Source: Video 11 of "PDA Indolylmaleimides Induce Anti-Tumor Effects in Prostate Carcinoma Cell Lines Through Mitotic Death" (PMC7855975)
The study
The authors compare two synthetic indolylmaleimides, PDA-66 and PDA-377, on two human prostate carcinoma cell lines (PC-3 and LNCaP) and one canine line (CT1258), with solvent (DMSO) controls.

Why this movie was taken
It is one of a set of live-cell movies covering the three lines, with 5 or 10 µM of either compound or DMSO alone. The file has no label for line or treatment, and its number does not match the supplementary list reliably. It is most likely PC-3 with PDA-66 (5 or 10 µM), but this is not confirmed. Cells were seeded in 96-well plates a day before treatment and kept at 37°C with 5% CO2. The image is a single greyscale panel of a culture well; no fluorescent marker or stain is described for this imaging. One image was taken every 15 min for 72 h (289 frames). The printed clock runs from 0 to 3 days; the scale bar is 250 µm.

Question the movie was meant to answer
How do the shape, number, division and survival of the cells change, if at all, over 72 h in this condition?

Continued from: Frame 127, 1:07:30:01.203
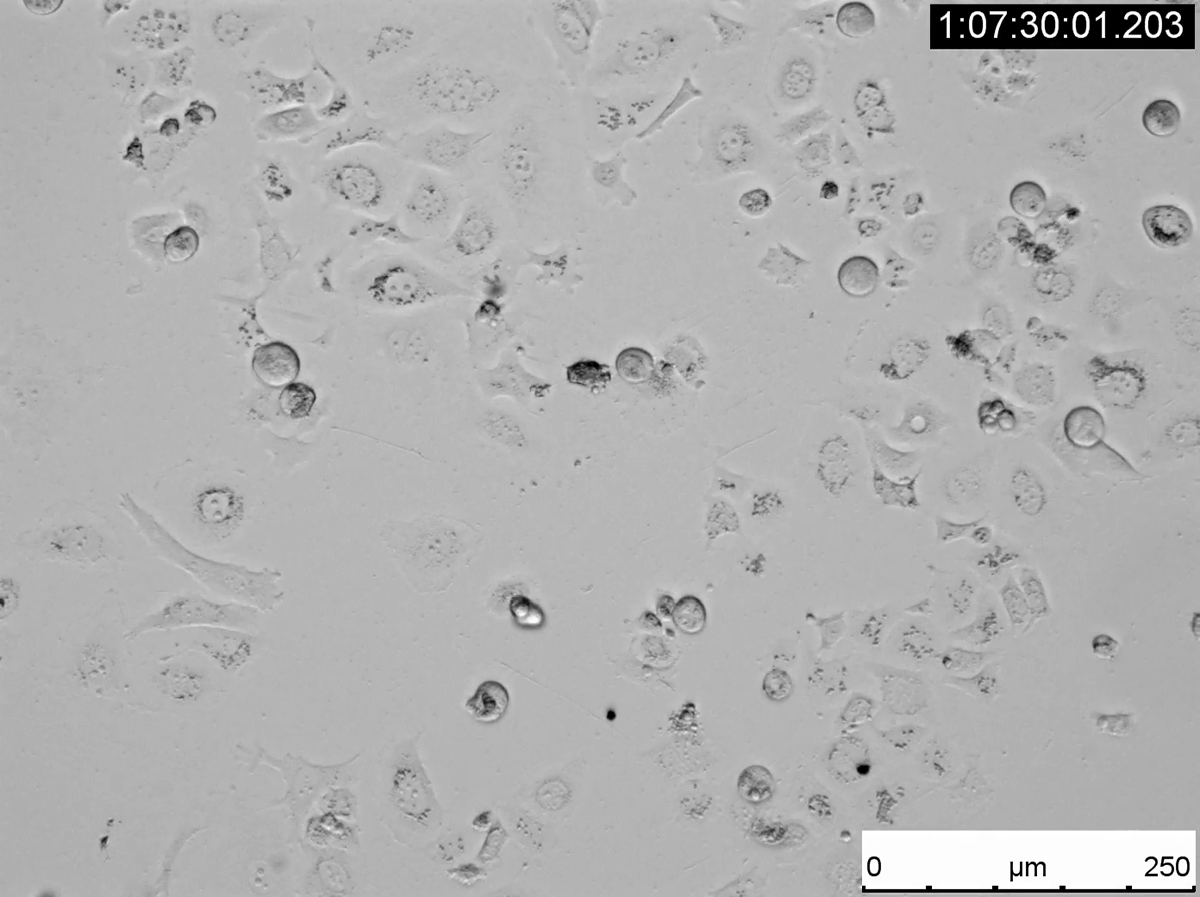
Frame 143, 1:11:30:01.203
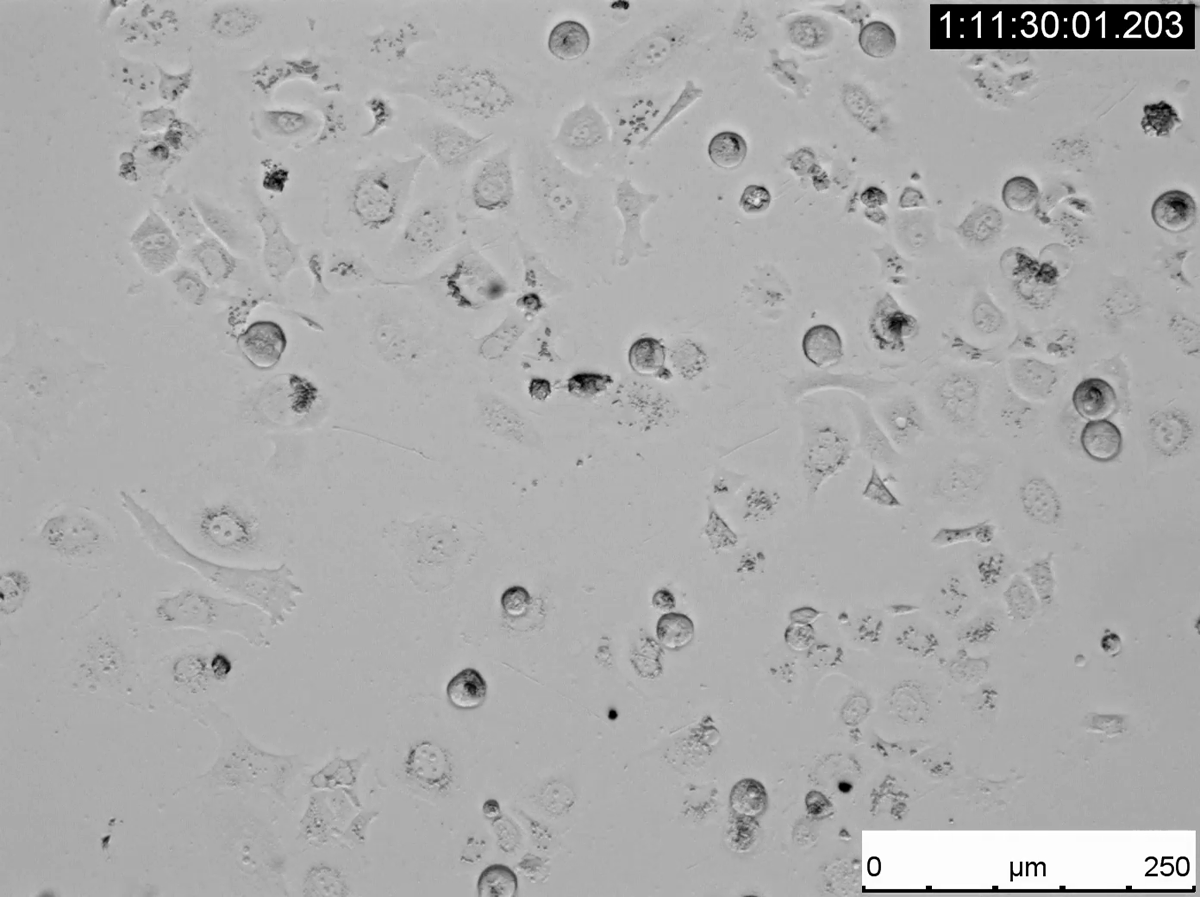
Entry into the rounded state now roughly balances exit, holding the pool near 15 spheres instead of draining it. The far-right cell completes its rounding by 08:15 and stays unsplit for over three hours, favouring mitotic-like arrest over transient stress. A broad granular neighbour rounds beside the tailed cell's sphere by 08:15, so that pair is not two daughters. New spheres appear in the upper centre by 10:15, so surviving large cells probably still cycle.

Exits differ in outcome. The four-lobed cell draws back into one body by 08:45 and flattens, supporting furrow regression and probably leaving a polyploid or multinucleate cell. The upper-left sphere lobes by 08:45 and gives way to flat cells. The uppermost far-right sphere becomes a dense, grape-like cluster by 10:15 and has not re-spread by 11:30, so failed exit or apoptosis remains possible.

Death probably continues among spread cells: a granular lower-left one shrinks into a dark ball by 08:45 without recovering.

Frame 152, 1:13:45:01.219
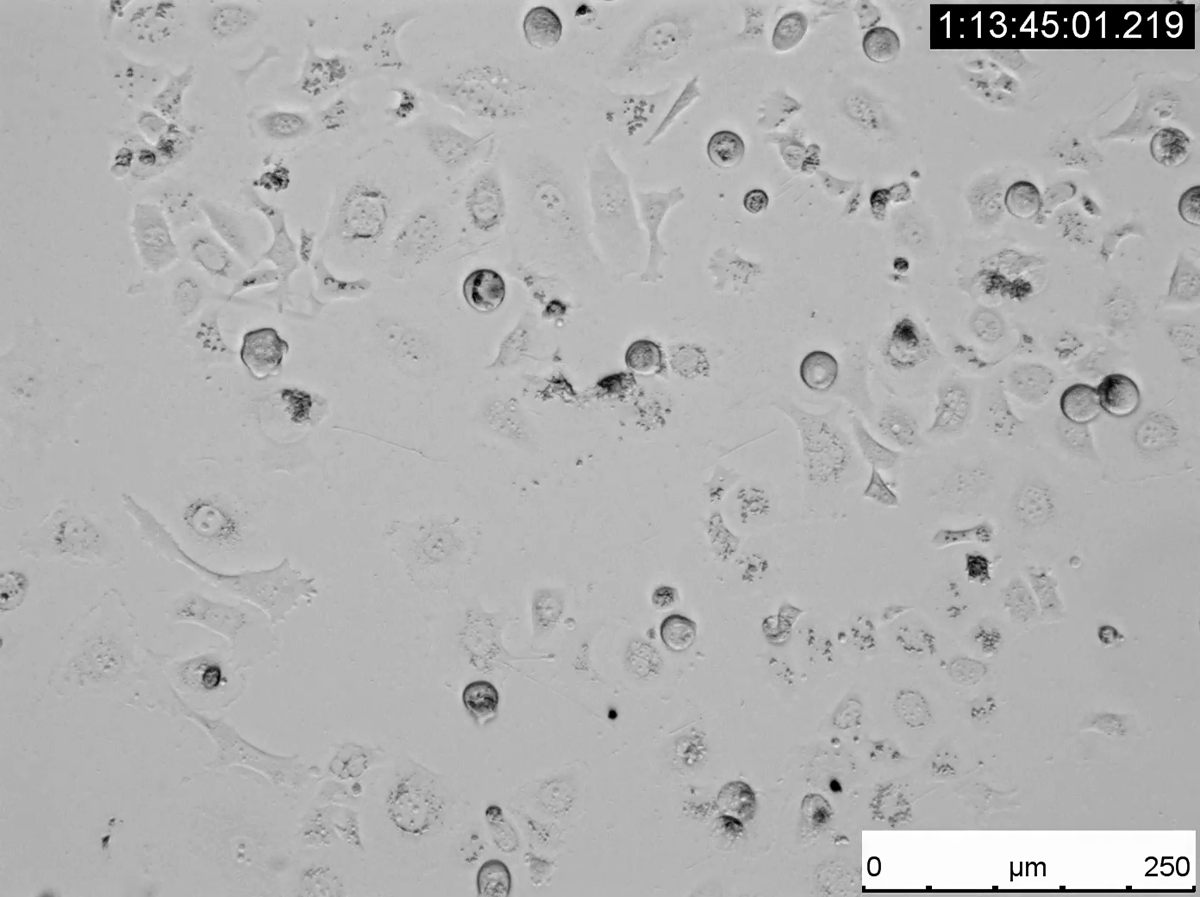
Entry and exit remain near balance, leaving 15 to 18 rounded cells after more than 37 h. A broad, granular cell left of centre stays spread until 12:30, then becomes a large sphere by 13:00. A flat cell near the upper edge has contracted into a thick-edged oval by 13:45, possibly also entering mitosis.

The grape-like cluster at the upper far right corrects my last note's apoptotic alternative: its lobes withdraw by about 12:30, leaving a granular, rounded body. The cell evidently kept cortical control, and incomplete furrows probably regressed, though it has not re-spread. The left-hand sphere turns angular from about 13:30, perhaps beginning cortical contraction.

A small lower-centre sphere flattens by 13:00 without lobing. It is the rounded remainder of the cell that lobed there at about 07:00, so a small sphere can be a slipped product that is slow to re-attach, rather than a cell in mitosis. The right-hand pair swivels around each other, still unsplit. Two small granular bodies, probably slippage fragments, condense into dark remnants by 13:30, consistent with delayed death.

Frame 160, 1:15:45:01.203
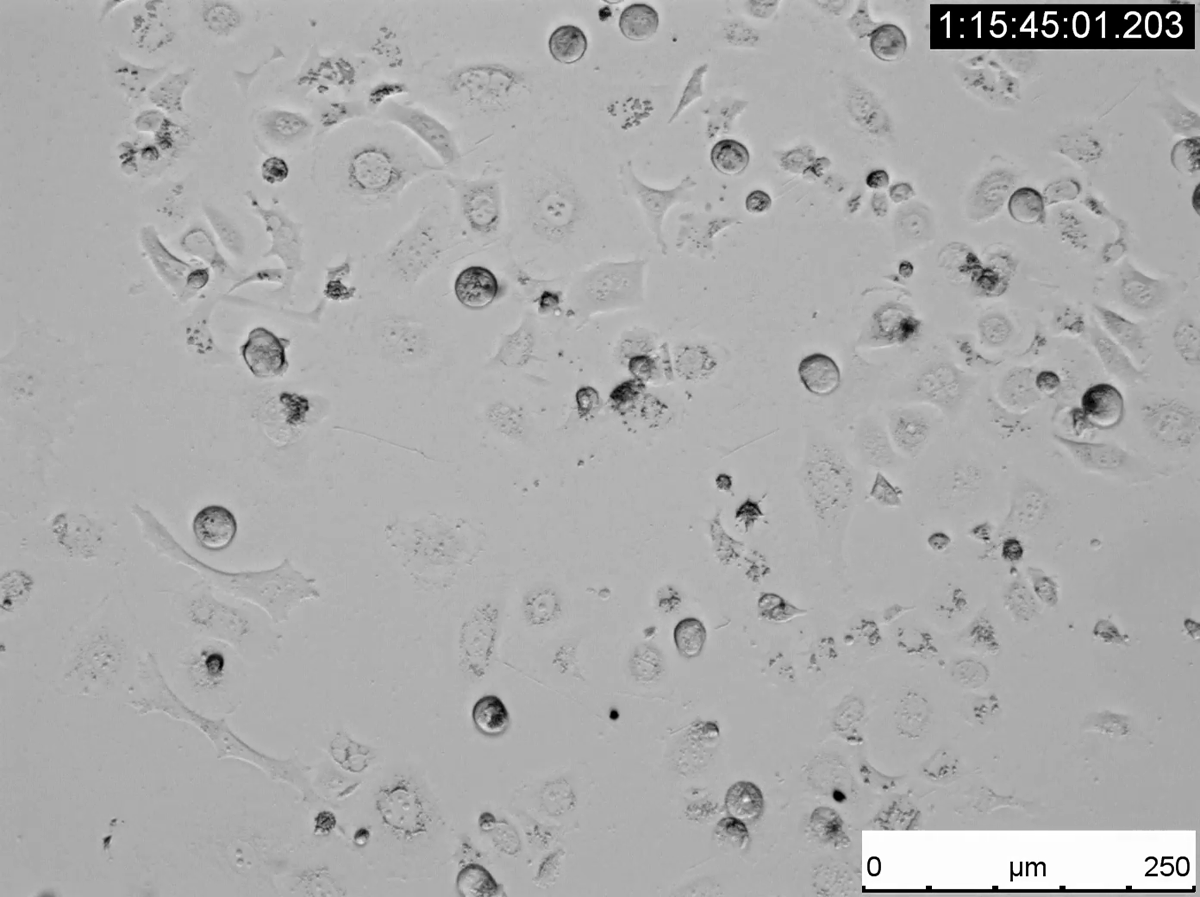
Delayed death is becoming more prominent, while entry and exit keep the rounded pool near 16. The left member of the right-hand pair stays smooth until 13:45, then erupts into a cluster of lobes within 15 min. It does not clearly re-spread: by 15:45 I can identify only a dense small ball and a remnant beside its intact partner. Catastrophic slippage or apoptosis fits better than recovery.

Several flat, granular bodies, probably slippage fragments, also shrink into dark balls, including one right of centre by 14:30 and two at lower left by 15:30. Unequal or missing chromosomes could explain such late failure.

Exit is not uniformly lethal: the central sphere beside the debris gives way to a flat body and a small dense one after 15:00. Entry persists, as a broad left-hand cell rounds by 14:30 and remains unsplit. The angular sphere has neither cleaved nor flattened, so its contraction is unusually slow. The upper oval is no longer visible, leaving its suggested mitosis unproven.

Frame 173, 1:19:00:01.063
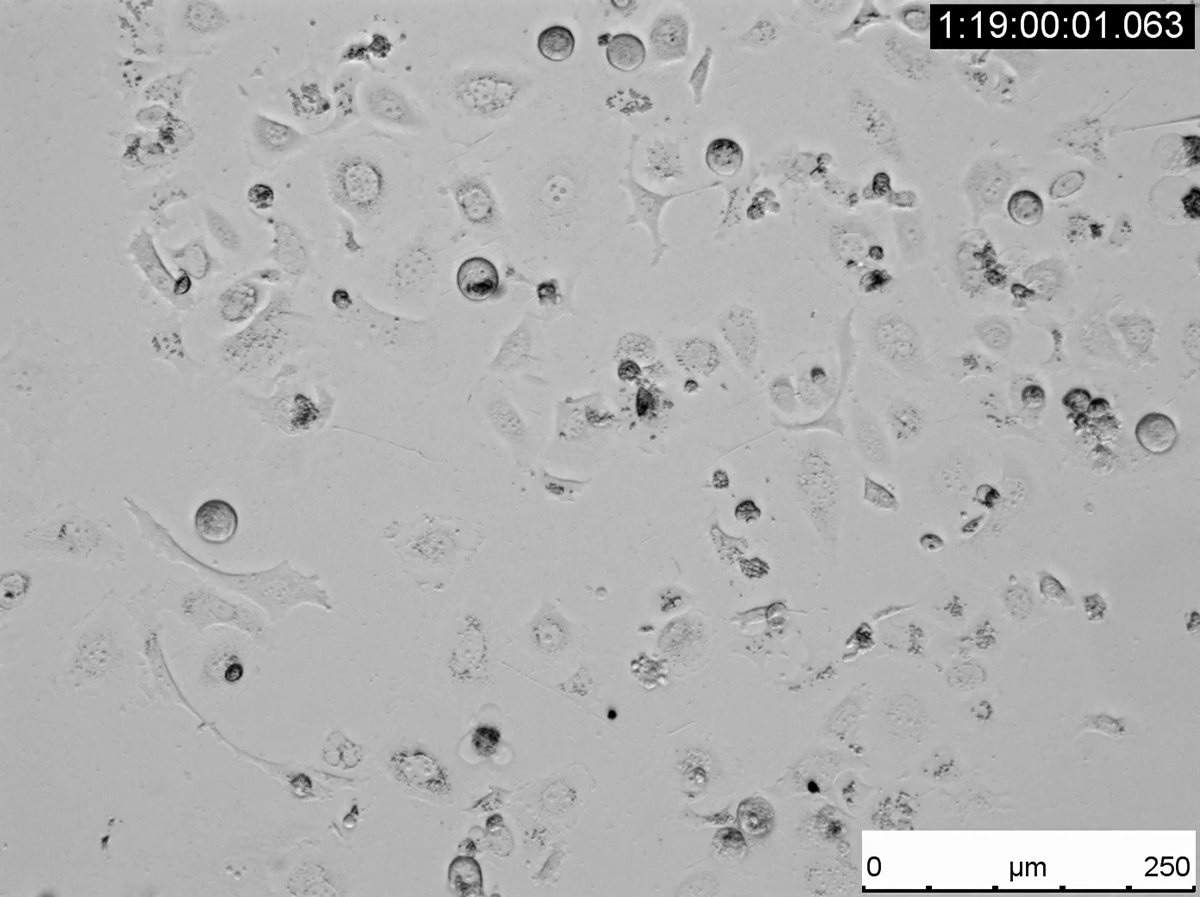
Exit from arrest outpaces entry again, cutting the rounded pool from about 16 to 10 or 11, but its outcomes are mixed. The sphere right of centre is smooth until 16:15, becomes a grape-like cluster by 16:45 and leaves two flatter bodies and a small dense one by 17:30. They persist to 19:00, so this slippage is survivable so far. The angular left-hand sphere, the giant cell that rounded between 00:45 and 01:45 and then stalled, finally breaks up at 17:00 after about 15 h and gives way to flat, granular cells.

A lower-centre sphere shows a delayed failure: it lobes by 16:45, flattens by 18:00, then contracts to a dark ball with large clear blisters by 19:00. Those blisters suggest membrane detachment or failing volume control, so it is probably dying.

The surviving right-hand partner lobes between 18:00 and 18:30, unresolved. Beside it, a broad granular cell rounds by 16:15 and stays unsplit for nearly three hours, so late entry into arrest continues. I see no normal two-way division.

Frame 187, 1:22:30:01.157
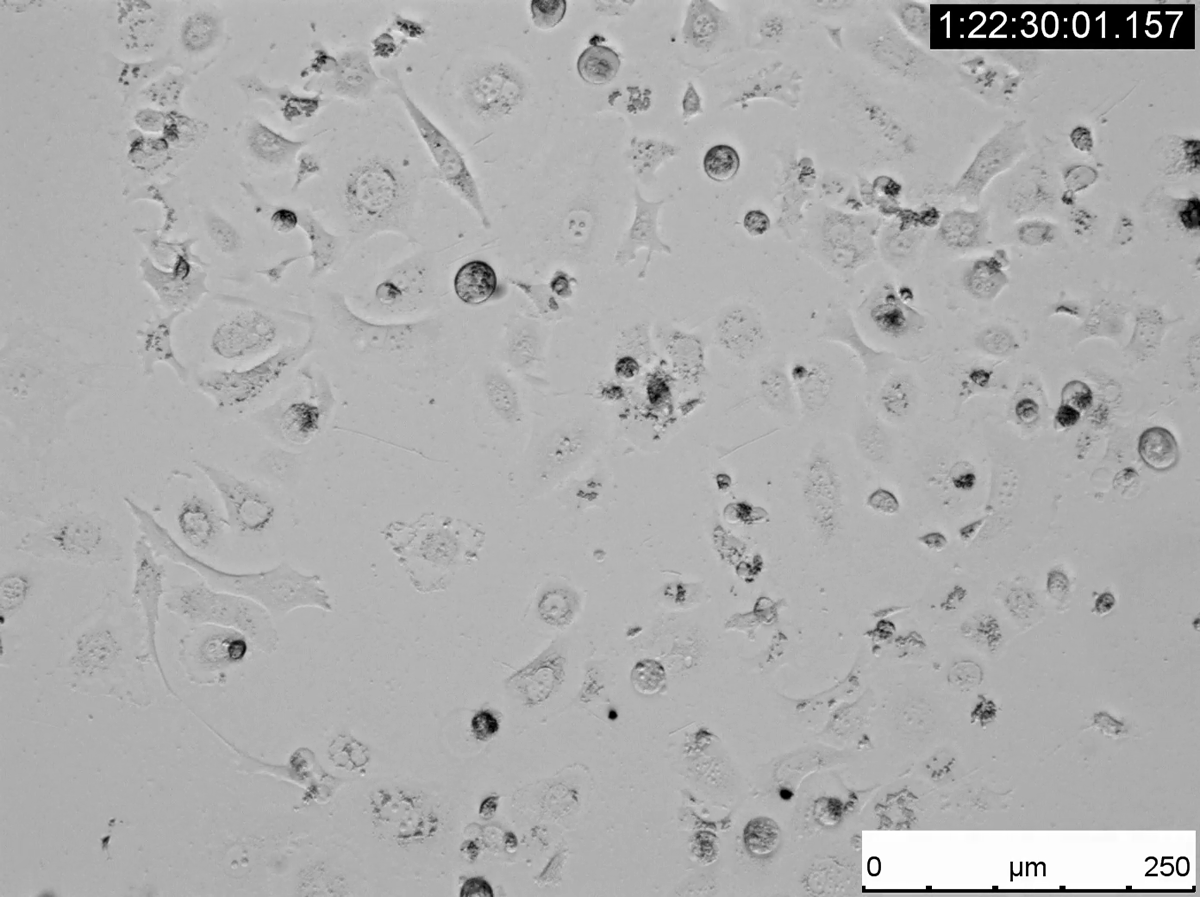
Exit still outpaces entry, trimming the rounded pool from 10–11 cells to about 8, and closely matched exits end differently. The late-rounding left-hand cell, arrested for about 6.5 h, is smooth at 21:00, a lobed cluster at 21:15, and two flat cells with visible nuclei by 22:30. The upper-right sphere, round for about 14 h, lobes at 21:00, becomes two smaller round bodies by 21:15 and then flattens. These are the nearest to two-way divisions so far, but the long delays and the left-hand cell's extra lobes argue against normal mitosis, and equal chromosome sharing cannot be judged.

The lobed right-hand partner instead condenses into dark bodies and debris without clearly re-spreading, so it is probably dying; its neighbour stays round, now for over six hours. The blistered lower-centre cell is reduced to a dense ball, supporting death.

One compact upper-left cell stretches into a long spindle by 22:00, so some interphase cells still polarise, probably with working actin and at least some microtubules.

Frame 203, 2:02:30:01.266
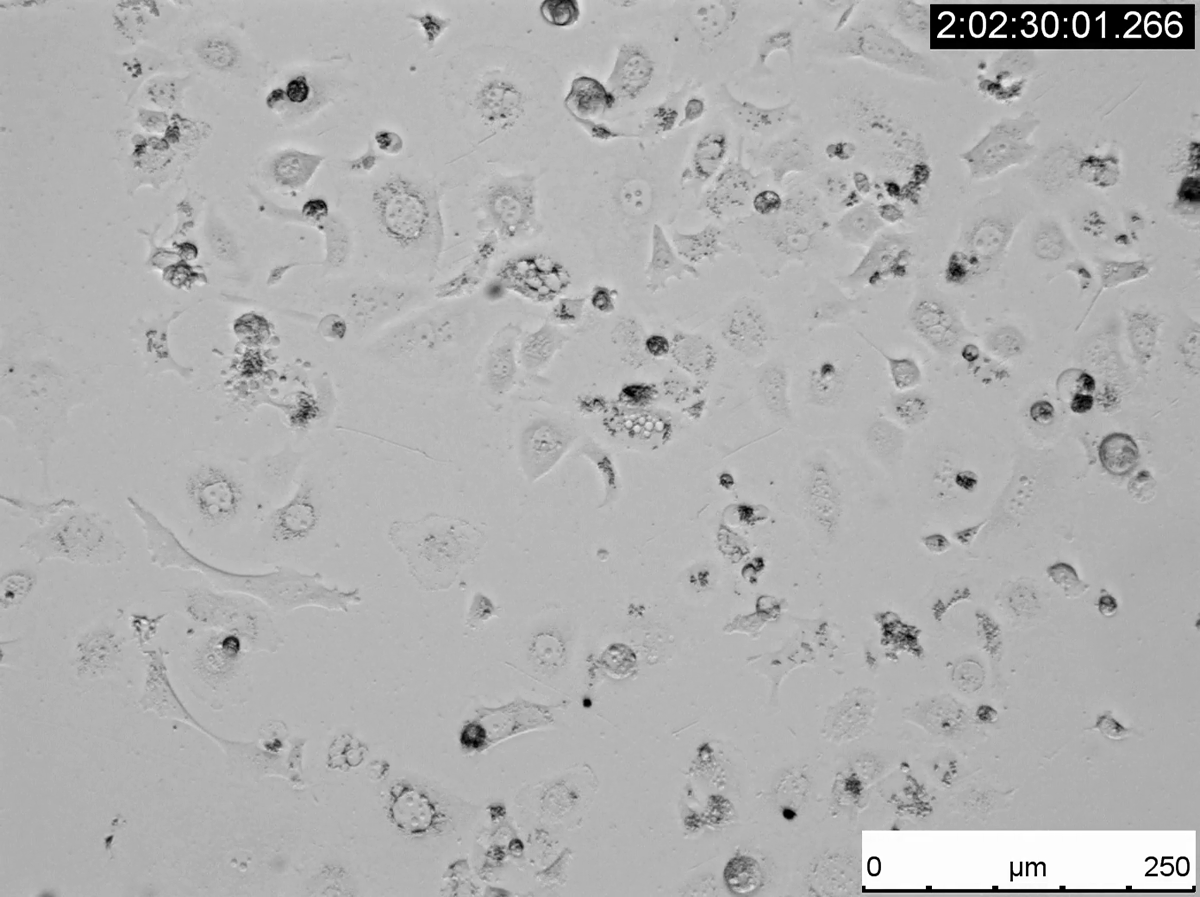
Exit from mitotic arrest leaves about six rounded cells instead of eight, and I see little new entry. The large sphere left of centre, round for about 12 h, keeps its outline until at least 00:30, breaks it by 01:15, and settles as one body packed with clear compartments by 02:30. A similar body appears beside the central debris by 00:15. The compartments could be many micronuclei formed around scattered chromosomes after slippage, or swollen vacuoles; unstained images cannot distinguish these. A sphere right of the upper centre also lobes by 00:00, leaving a granular oval, probably another slipped cell.

Death now also takes broad cells that are already spread: two adjoining left-hand ones collapse in turn by 23:30 and 00:15, then shed blebs and debris. They are flat products of the angular sphere that broke up at about 17:00, so here failure follows abnormal mitotic exit by 6–7 h.

The far-right sphere remains unsplit after more than ten hours. Nearby, a small cell on a long thread is drawn back upward between 01:15 and 01:30, so adhesion and contractility still work in some survivors.

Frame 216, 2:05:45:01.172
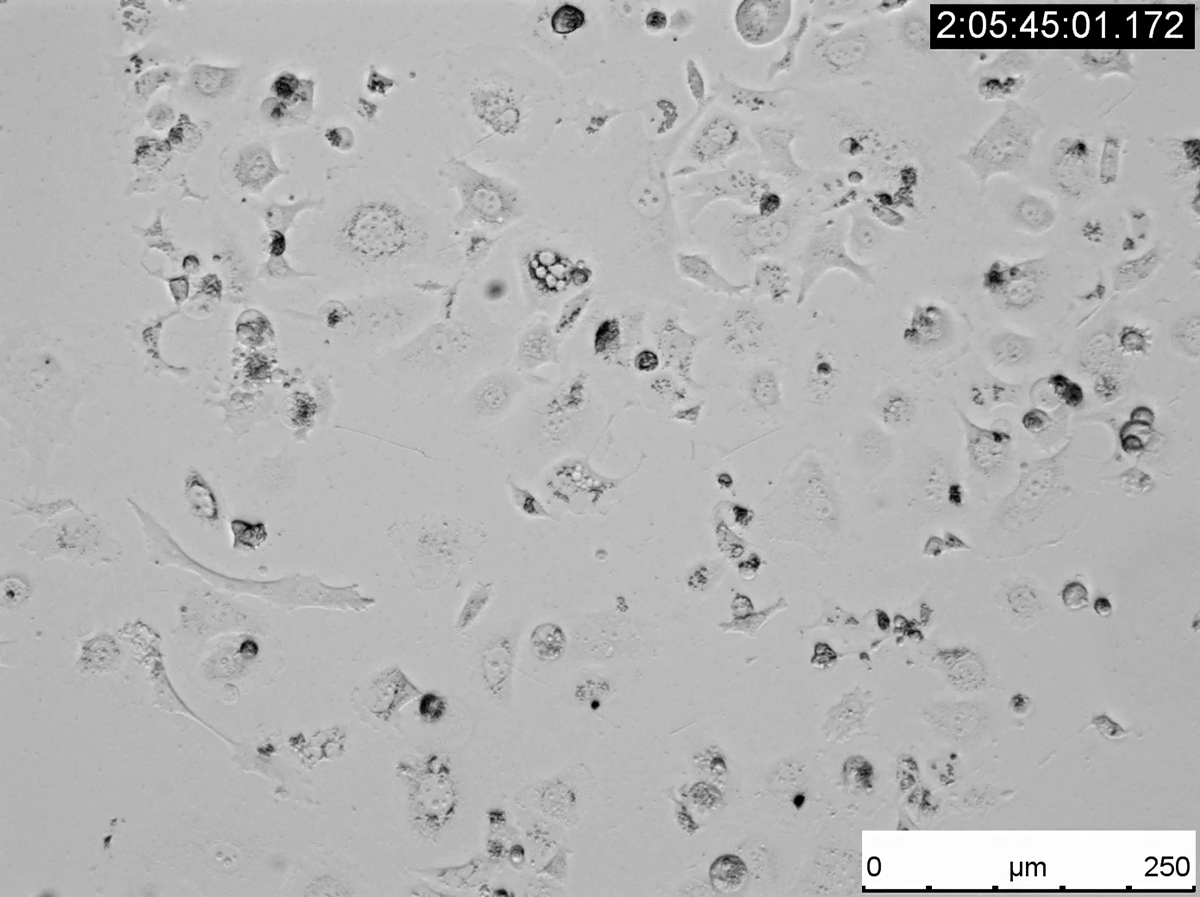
Slippage has now claimed the far-right cell after nearly 13 h of rounding, leaving only about five clear spheres. Round since about 16:15 the previous day, it stays smooth until 04:45 and is a lobed cluster by 05:00. It has not re-spread by 05:45, so its fate is open. A very large round body at the upper edge is new, but may have entered from outside the field.

Other rounded cells fail outright: near the upper edge, a rounded pair breaks up at about 03:00 and is replaced by a dense dark ball by 04:00 that does not re-spread, probably dying.

Death also continues from the spread state. A left-hand cell with a visible nucleus is flat at 04:30, blebbed and dark by 04:45, then shrunken and angular. It is one of the two products of the nearly two-way exit at 21:15, about 7.5 h earlier; its sister has narrowed into a thick-edged oval, perhaps also failing. That split therefore did not yield a lasting pair.

The two compartmented bodies diverge. One condenses around fewer, larger clear spaces; the other loses most of its compartments and extends thin processes. Such rapid remodelling favours vacuoles over the micronuclei I suggested earlier. Below them, a flat cell beside a dark ball repeatedly reshapes and swings around it, so some survivors remain motile.

